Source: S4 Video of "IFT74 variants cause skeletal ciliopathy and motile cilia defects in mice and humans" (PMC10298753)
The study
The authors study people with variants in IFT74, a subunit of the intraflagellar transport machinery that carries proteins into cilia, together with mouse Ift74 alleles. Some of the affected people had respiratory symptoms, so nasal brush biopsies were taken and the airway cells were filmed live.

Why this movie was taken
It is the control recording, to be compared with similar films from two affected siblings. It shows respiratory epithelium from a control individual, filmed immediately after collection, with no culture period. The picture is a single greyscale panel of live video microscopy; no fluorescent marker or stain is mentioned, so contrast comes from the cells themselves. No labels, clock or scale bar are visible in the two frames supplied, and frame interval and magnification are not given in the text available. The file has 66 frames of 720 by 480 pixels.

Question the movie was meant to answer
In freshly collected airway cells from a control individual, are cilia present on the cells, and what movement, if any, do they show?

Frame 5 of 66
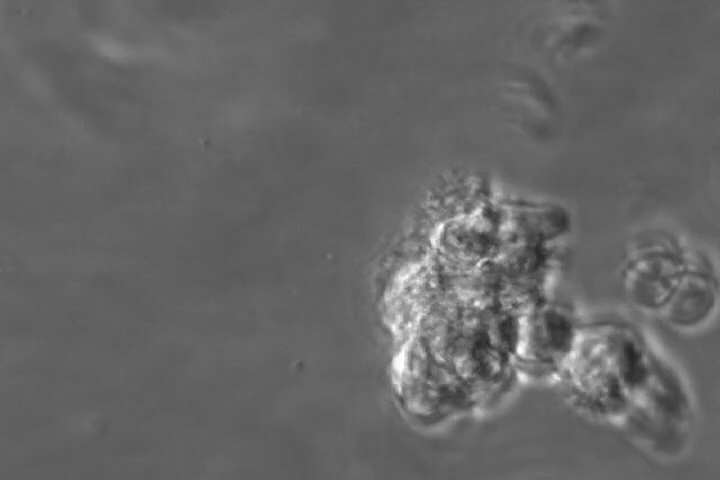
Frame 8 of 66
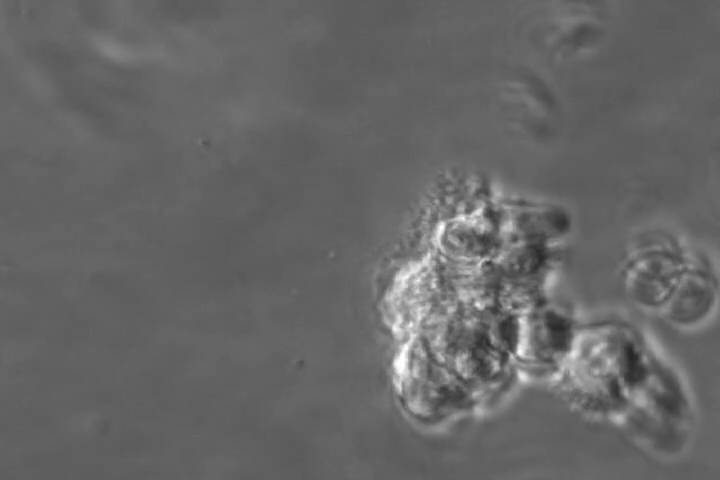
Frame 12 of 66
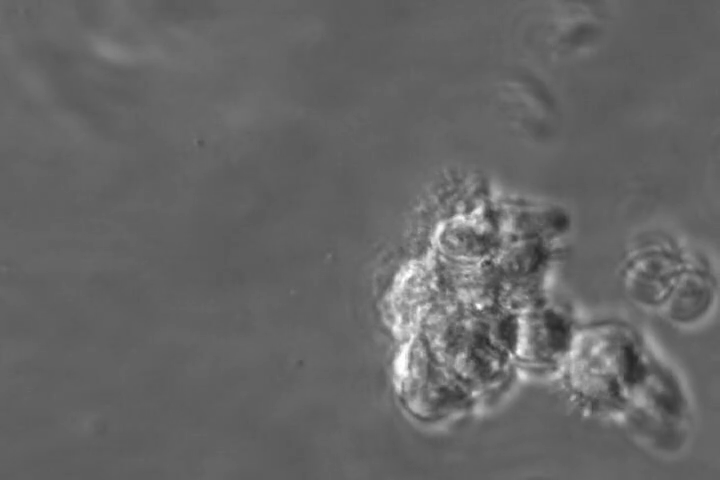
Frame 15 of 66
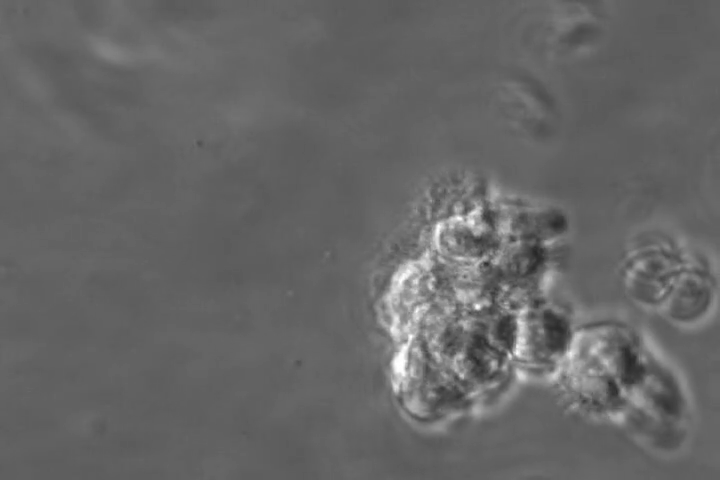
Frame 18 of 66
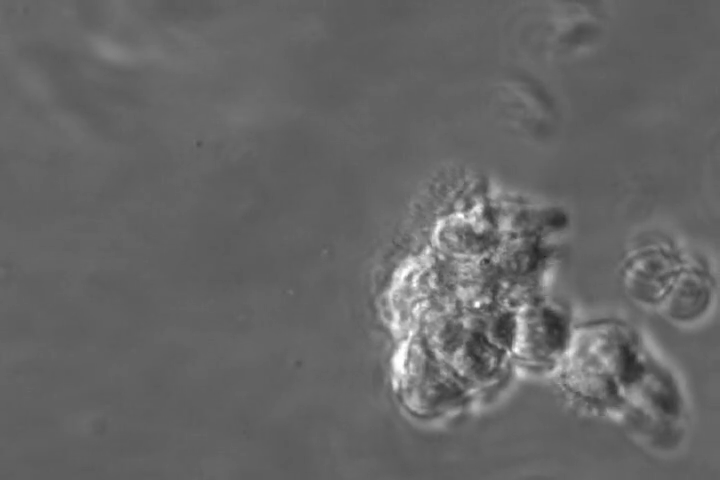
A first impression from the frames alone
Two ciliated surfaces repeat close to 2:1 in frames, so the two rates may be one beat seen differently. The notes put the attached cell at about 5.3 frames per cycle and the facing flank at about 10, and read this as cells beating at different rates. The near-integer ratio deserves suspicion. A cilium viewed obliquely can cross the focal plane twice per beat, once in the power stroke and once in the recovery stroke, which would double the apparent texture rate. Both surfaces could then share one beat. Alternatively, the flank cell beats at half rate because it is damaged, short of ATP or under higher load, or the unknown frame interval aliases one of them. The choice matters because it decides whether this control shows uneven beating between cells.

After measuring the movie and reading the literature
Three ciliary rates, not one beat seen twice
In one clump of freshly brushed control airway cells, three ciliated patches repeat every 5.2, 6.2 and 10.1 frames, so the near 2:1 relation between two of them is most likely a coincidence; uneven rates within one brushed sample are already known.

The first reader saw cilia on an attached cell repeating every 5.3 frames and cilia on the facing flank every 10, and suspected one beat counted twice. Both numbers are real, but the flank has two domains, and the pair is probably not 2:1.

First, what speaks against my reading. This is one clump in one 62-frame movie. Exact 2:1 lies just outside the interval, not far from it. The attached cell has some weak power near 10-11 frames. Single shafts could not be tracked, and the frame interval of the posted file is unknown.

After registering each cell body, the attached cell's lower edge repeats every 5.22 frames, the upper flank every 10.14 and the lower flank every 6.24. By tile, 18 of 28, 9 of 12 and 10 of 12 agree with these values. The flank domains overlap in places. With errors that include time, the ratios are 1.94 (1.885-1.995), 1.62 and 1.20. The clump therefore needs at least two rates even if the first pair were one beat.

For that pair, I simulated an exact 2:1. It gave a ratio as low as 1.94 in 3 of 160 runs. A double count also predicts that alternate cycles differ. In 13 of 15 tiles the attached cell looks more like itself after one counted cycle than after two, and its power at half rate is matched by 13 of 80 noise runs. An artificial half-rate signal at half the beat's amplitude is detected; one at a fifth is barely visible. The upper flank returns at 10 frames and is in antiphase at 5; its weak 4.9-frame component looks like the harmonic that all three patches show.

The simplest reading is that patches of a brushed fragment beat at their own rates. That each patch is one cell is inferred, and the cause of the slow patch is untested. The Methods' 200 frames per second would imply 20-38 Hz, so absolute rates and true ratios should not be quoted. Different apparent rates under one frame interval still mean different rates.

None of the 3 patient movies resolves ciliary tufts well enough to compare. The paper says only 'expected motility', and Fig 3 plots no beating. A variety of frequencies within one nasal brushing is already in print (PMC4518898), as are frequency patches in intact zebrafish epithelium (PMC9940908). The finding is ordinary; its use is a caution against quoting one beat rate per film.

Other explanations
1. Attached cell and upper flank share one beat, counted twice on the attached cell: about 7%. For: ratio 1.94 [1.885-1.995] is close; weak unsignificant power near 10-11 frames; phase locking 0.92, which any pair this close to 2:1 shows in 62 frames. Against: true 2:1 gave 1.94 or less in only 3 of 160 simulations; alternate cycles do not differ in 13 of 15 tiles; 5 of 5 windows below 2. It would still leave the lower flank at its own rate. A perfectly symmetric beat could hide any half-rate trace.
2. Upper flank at literally half rate through damage, low ATP or load: about 5%. Same ratio evidence against. Slowing that is not an exact halving belongs to the best explanation, and its cause is untested.
3. Aliasing or frame skipping as the sole cause of different rates: about 3%. One sampling interval maps one fundamental to one apparent rate, so the difference survives (reasoning). But Hz and true ratios cannot be read: at the Methods' 200 frames/s the rates would be about 38, 32 and 20 Hz, too fast for airway cilia (established knowledge), so the posted file was probably resampled, or filmed otherwise (inference).
4. Drift, codec or passive rocking: about 3%. Registration and background controls argue against it. Some 0.16-0.17 motion appears in the bridging cell and attached body, perhaps rocking by the lower tuft (inference).

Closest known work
Nearest: PMC4518898 (opened in full, a one-page abstract): human nasal brushings, high-speed video, stabilised, frequency estimated region by region; mentions 'the variety of frequencies we can observe on a single sample'. Same tissue and same finding. It does not discuss 2:1 ratios. What is left as new: only the check that this particular near-2:1 pair is not a double count, which is a technical note.
PMC9940908 (passages opened): zebrafish nose; beat frequency is heterogeneous in stable patches, and cilia on one cell beat at similar frequency. Same principle, different animal, intact tissue.
PMC3607980 (passages) and PMC10394421 (passages): FFT maps and histograms of beat frequency within a field; same method, no 2:1 test in the passages read.
PMC10527713 (passages): healthy nasal brushings; selects intact edges of at least 50 um and notes temperature dependence.
PMC6467870 (opened): only a motion-detection passage returned; not used.

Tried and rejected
Phase locking of attached cell with doubled upper-flank phase: 0.92, but 62 frames cannot separate 1.94 from 2 by phase slip. Peak values below about 0.1 over the main cluster: slow drift and low-frequency power, not counted as beats. Top tuft and left edge: no clear recurrence. Patient films: no usable ciliary rates. Upper-flank kymograph: too diffuse to count swings. Single shafts could not be followed through a beat. A first version of the time-surrogate script returned no output and was rerun on fewer pixels.

